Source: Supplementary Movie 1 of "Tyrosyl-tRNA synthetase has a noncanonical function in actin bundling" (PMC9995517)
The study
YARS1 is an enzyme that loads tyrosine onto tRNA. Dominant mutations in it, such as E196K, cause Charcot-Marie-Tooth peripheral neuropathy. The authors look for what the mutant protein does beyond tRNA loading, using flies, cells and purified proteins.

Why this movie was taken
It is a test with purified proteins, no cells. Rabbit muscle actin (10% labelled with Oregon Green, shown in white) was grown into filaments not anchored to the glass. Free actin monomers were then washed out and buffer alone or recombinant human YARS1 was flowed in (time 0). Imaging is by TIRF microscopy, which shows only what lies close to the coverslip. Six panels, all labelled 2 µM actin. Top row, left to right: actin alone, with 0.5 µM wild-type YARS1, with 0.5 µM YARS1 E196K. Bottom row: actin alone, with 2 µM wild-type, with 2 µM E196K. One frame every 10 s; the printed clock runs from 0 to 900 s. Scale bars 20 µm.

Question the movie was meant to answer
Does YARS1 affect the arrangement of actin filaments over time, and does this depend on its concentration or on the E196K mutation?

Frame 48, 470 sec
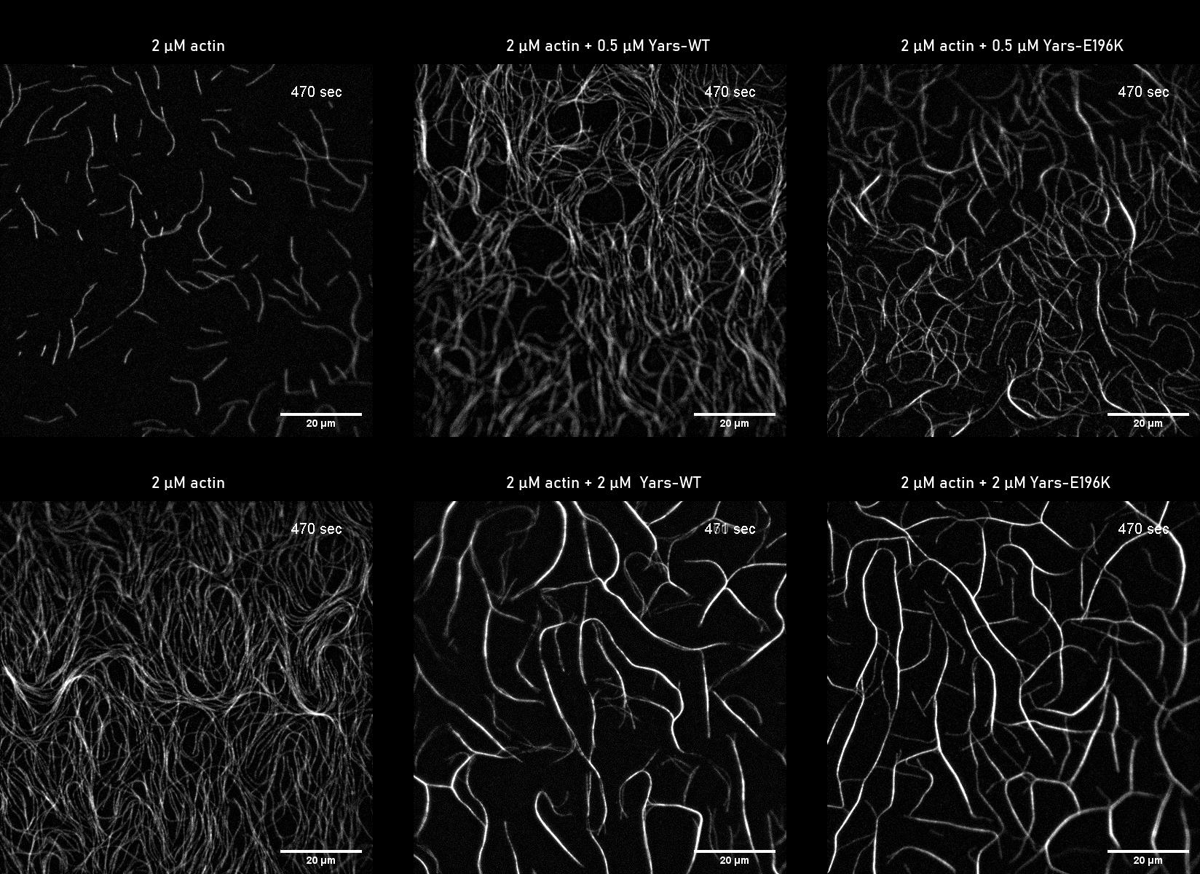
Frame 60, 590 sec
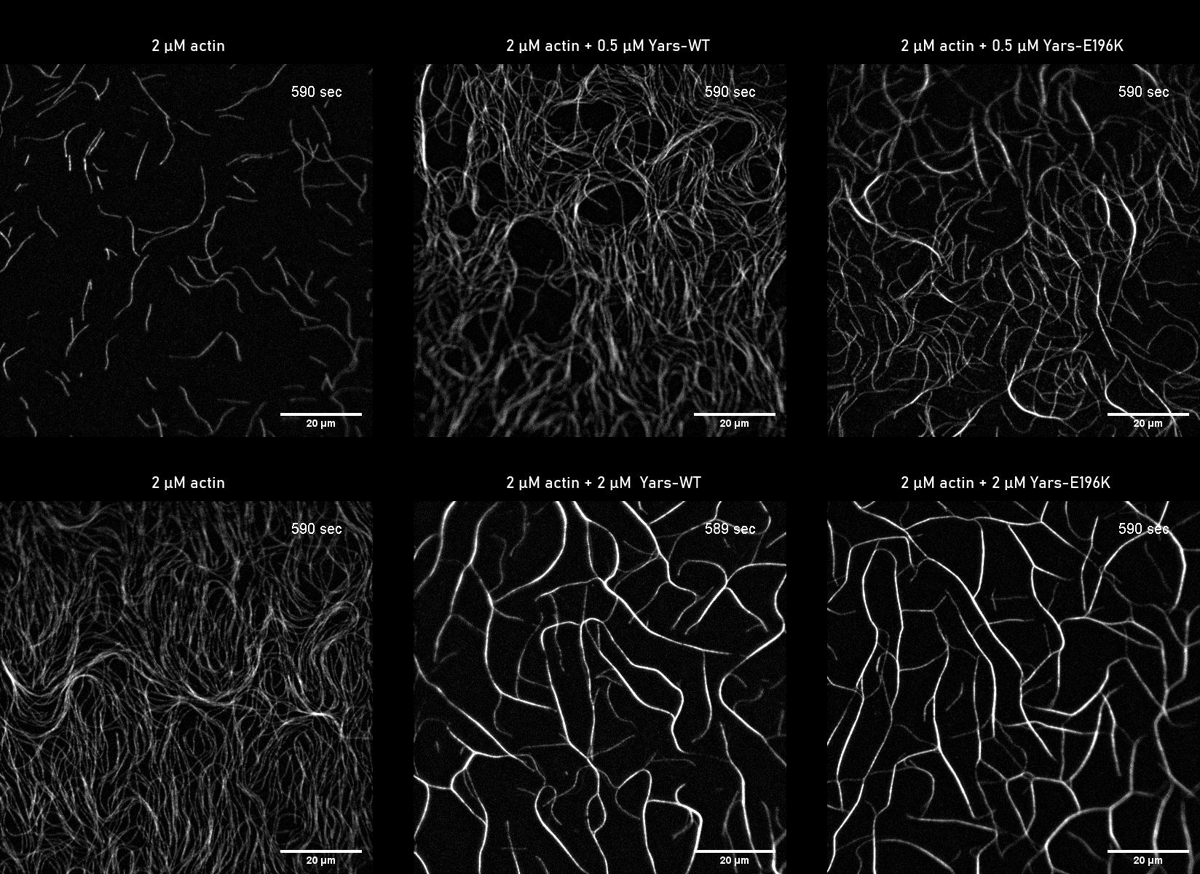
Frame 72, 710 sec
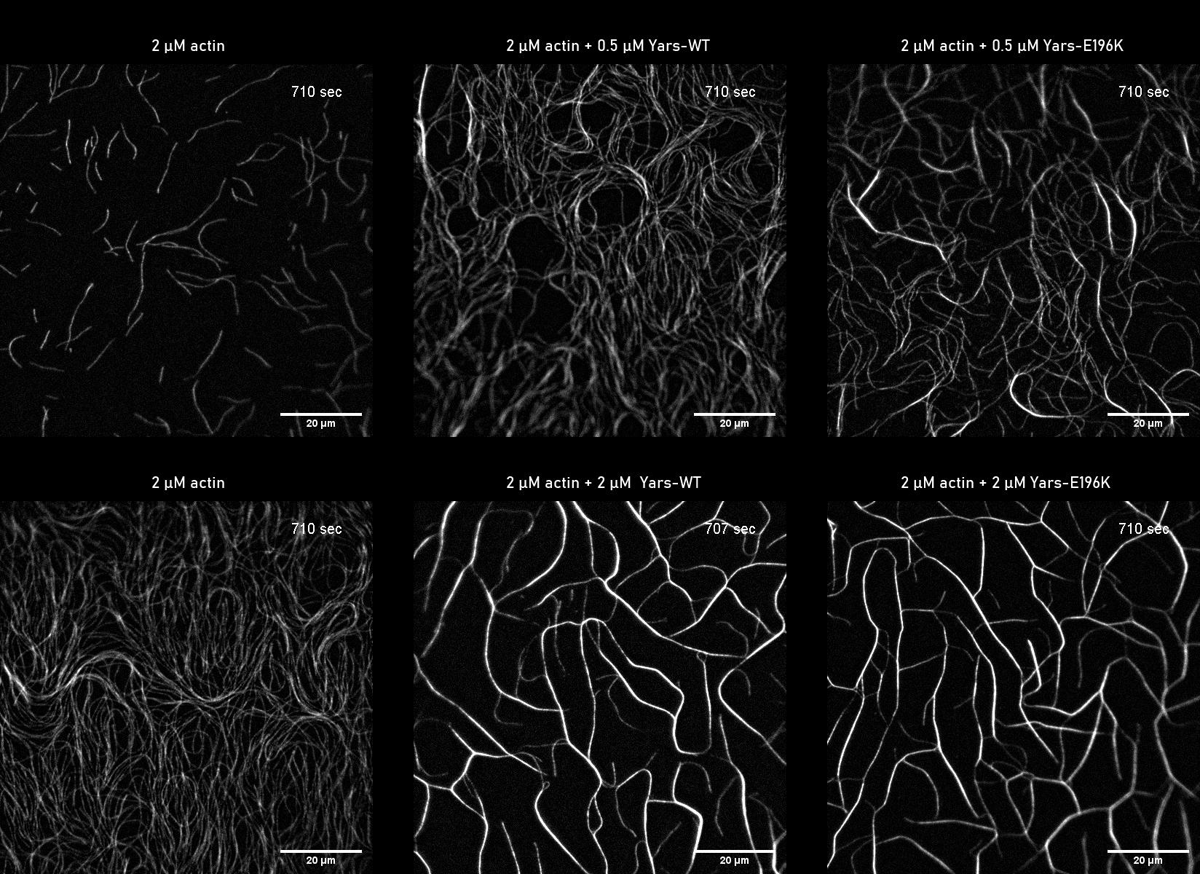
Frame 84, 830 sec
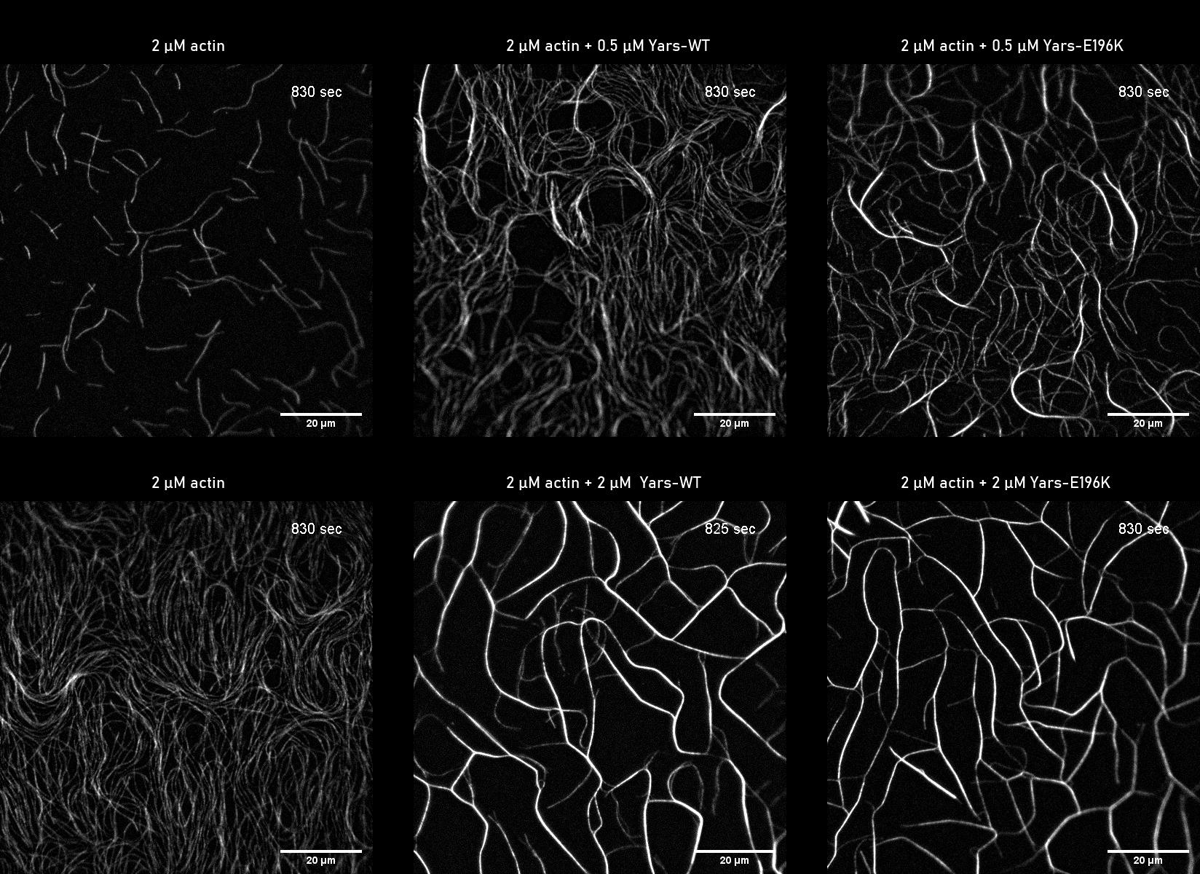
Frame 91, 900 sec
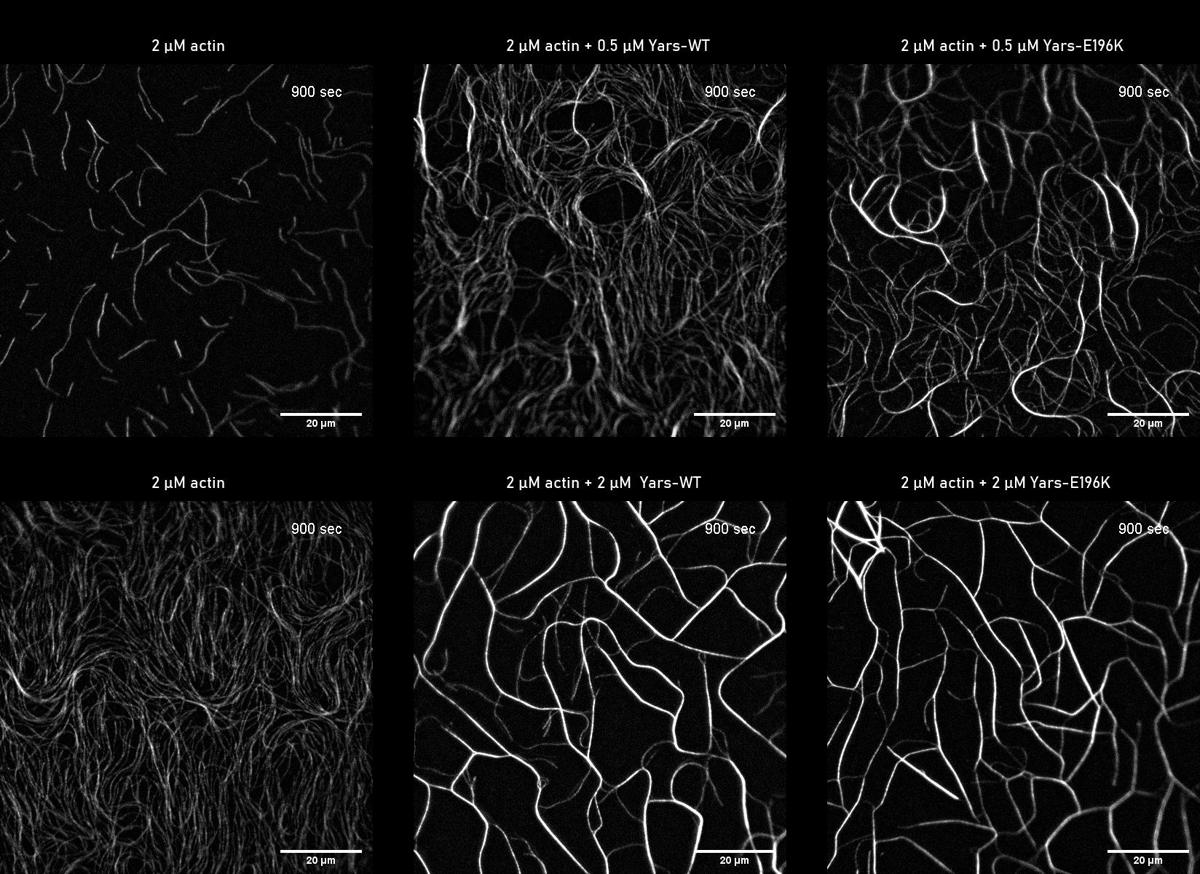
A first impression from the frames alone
A star of thick, straight bundles assembles late around one spot. Seen: small bright pieces at the corner from about 700 s become several thick, straight strands meeting near one point by about 890-900 s, unlike the thinner, curved polygons elsewhere. Nothing similar is visible in the wild-type 2 µM field. Inference: either a rigid cluster formed in solution is settling, or a YARS1-rich aggregate acts as a hub that collects bundles. Star-like organisation by a passive crosslinker, with no motor present, would need explaining. It is one event, cut by the field edge.

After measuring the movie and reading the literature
Ready-made actin bundles land late, not a star
What looks like a star of actin growing around a hub is several already-formed actin bundles that come into the thin imaged layer one after another late in the recording, and single bundles do the same elsewhere, once with the normal protein.

The late arrival is real, but it is not a star around one spot. Newly bright strand in the corner goes from 2 µm at frame 71 to 18 µm at frame 74, stalls, then reaches 61 µm at frame 91, while the rest of the panel gains about 6%. The strands meet at three vertices that appear at different times. They are brighter than most of the network but overlap its brightest, with much clipping, and are not unusually straight.

Nor is it one event. I count six sites of late arrival: four in 2 µM E196K, one in 0.5 µM E196K, one in 0.5 µM wild type, where the bundle has a frayed tip, and none in 2 µM wild type. The many-stranded cluster is 1 of 4 YARS1 fields. With one field per condition, no mutant effect can be claimed.

What cannot be tested comes first: there is no z-stack and YARS1 is unlabelled. What is seen is that actin is added, not gathered. Scoring the two corner waves separately gives seven measurements; in all seven the strand gains signal with no matching loss nearby (change elsewhere -10% to +39% of the gain). Pixels brighten at a step (median 0 frames in six, 1 in the seventh), against medians of 3 and 6 frames for the surface network. That contrast is not clean: 19-33% of network pixels are also abrupt. Strands extend 3-9 µm per 10 s and stop at fixed length, too fast for polymerisation, with monomer washed out. The simplest reading is that bundles made above the TIRF layer attach and lie down. Two of the six sites are at a panel edge and could have entered sideways; four begin inside. A YARS1 focus travelling within the cluster is not excluded.

The paper reports cables with both proteins and warns of 'stickiness'. Its Fig. 2g row appears to crop the cluster away, leaving a scrap at the corner. Supplementary Fig. 5f could not be opened; its legend says only bundles and cables.

Motor-free asters need no special cause. Methylcellulose alone makes them, in networks 10-15 µm deep, and at the 0.5% used here it bundles denser actin. Alpha-actinin does so in vesicles. What remains is a caution for the assay: brightness at the glass mixes local bundling with arrival of bundles made elsewhere. Interest is low.

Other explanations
(1) YARS1-rich aggregate as a hub gathering bundles: about 0.08. For: vertices; 'stickiness' with YARS1; one thin bundle disappears where the rod lands, with 10% loss elsewhere in that window. Against: three vertices, not one; corner waves show -7% and +7% change elsewhere, so no in-plane gathering; network not pulled in. An aggregate carried within an arriving cluster is not excluded: YARS1 unlabelled, vertices clipped.
(2) Sideways entry from outside the field: about 0.08 for the corner, which the edge cuts; does not explain the 4 interior sites.
(3) Debris carrying actin: about 0.02. Against: distinct strands, isolated bundles behaving alike.
(4) Focus, stage or splice artefact: about 0.01. Against: surroundings steady, no duplicate frames.
(5) Mutant-specific cluster (a question of cause, can coexist with landing): 5 of 6 sites are in E196K and the only cluster is in 2 µM E196K, with 0 in 2 µM WT; but 1 of 6 is wild type, fields are 1 per condition, and straightness is not exceptional.

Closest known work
Nearest: PMC9481034 (opened): methylcellulose alone makes motor-free actin asters with thick bundles, 9-13 µm mean vertex spacing, one or two layers usually 10-15 µm deep. Same: passive, methylcellulose, joined vertices. The corner vertices are about 11, 12 and 16 µm apart, but three points are no test. Differs: 11.9 µM actin, 2% methylcellulose droplet, no crosslinker, no landing described in the parts read.
PMC2443286 (passages opened): from 0.2% methylcellulose 9.5 µM F-actin bundles; bundle network at 0.5%, no crosslinker.
PMC8478941 (passages opened): alpha-actinin alone gives peripheral asters in vesicles without motors; needs confinement.
PMC9479110 (passages opened): fascin bundles of long filaments merge into networks in TIRF with 0.5% methylcellulose; zippering described; late landing not seen in passages read.
PMC9995517 (opened): source. A check gave no other YARS1-actin bundling paper.
Left as new: only that, in this YARS1 assay, bundles arrive late and ready-made, so surface brightness partly reports material formed elsewhere.

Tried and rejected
Single centre: rejected. In-plane gathering: mass balance, no matching loss in 7 of 7 measurements, though a small loss (7-10%) occurs in 2. Extreme straightness: rejected. Thickness: first measure dropped junction points; targeted profiles used (the 'rod?' line missed and is ignored).
Measurements against my reading: 19-33% of ordinary network pixels also brighten within 1 frame; the 0.5 µM E196K event is slower; slight haze before arrival in 4 of 7; corner strands are brighter than most of the network, so the first reader was right on that; no arrival in 2 µM WT. The abrupt-arrival detector also gave a small early signal in 2 µM WT (8 px, one of five thresholds, focus unsteady) and a few px in E196K before f61; it is weak in dense fields, blind to faint or slow arrivals, and masks the clock and scale bar. The 2 µM WT clock steps by about 10.7 s. Settling by gravity judged too slow (estimate only). Untestable here: z-position, YARS1 content, filament polarity, replicate fields.

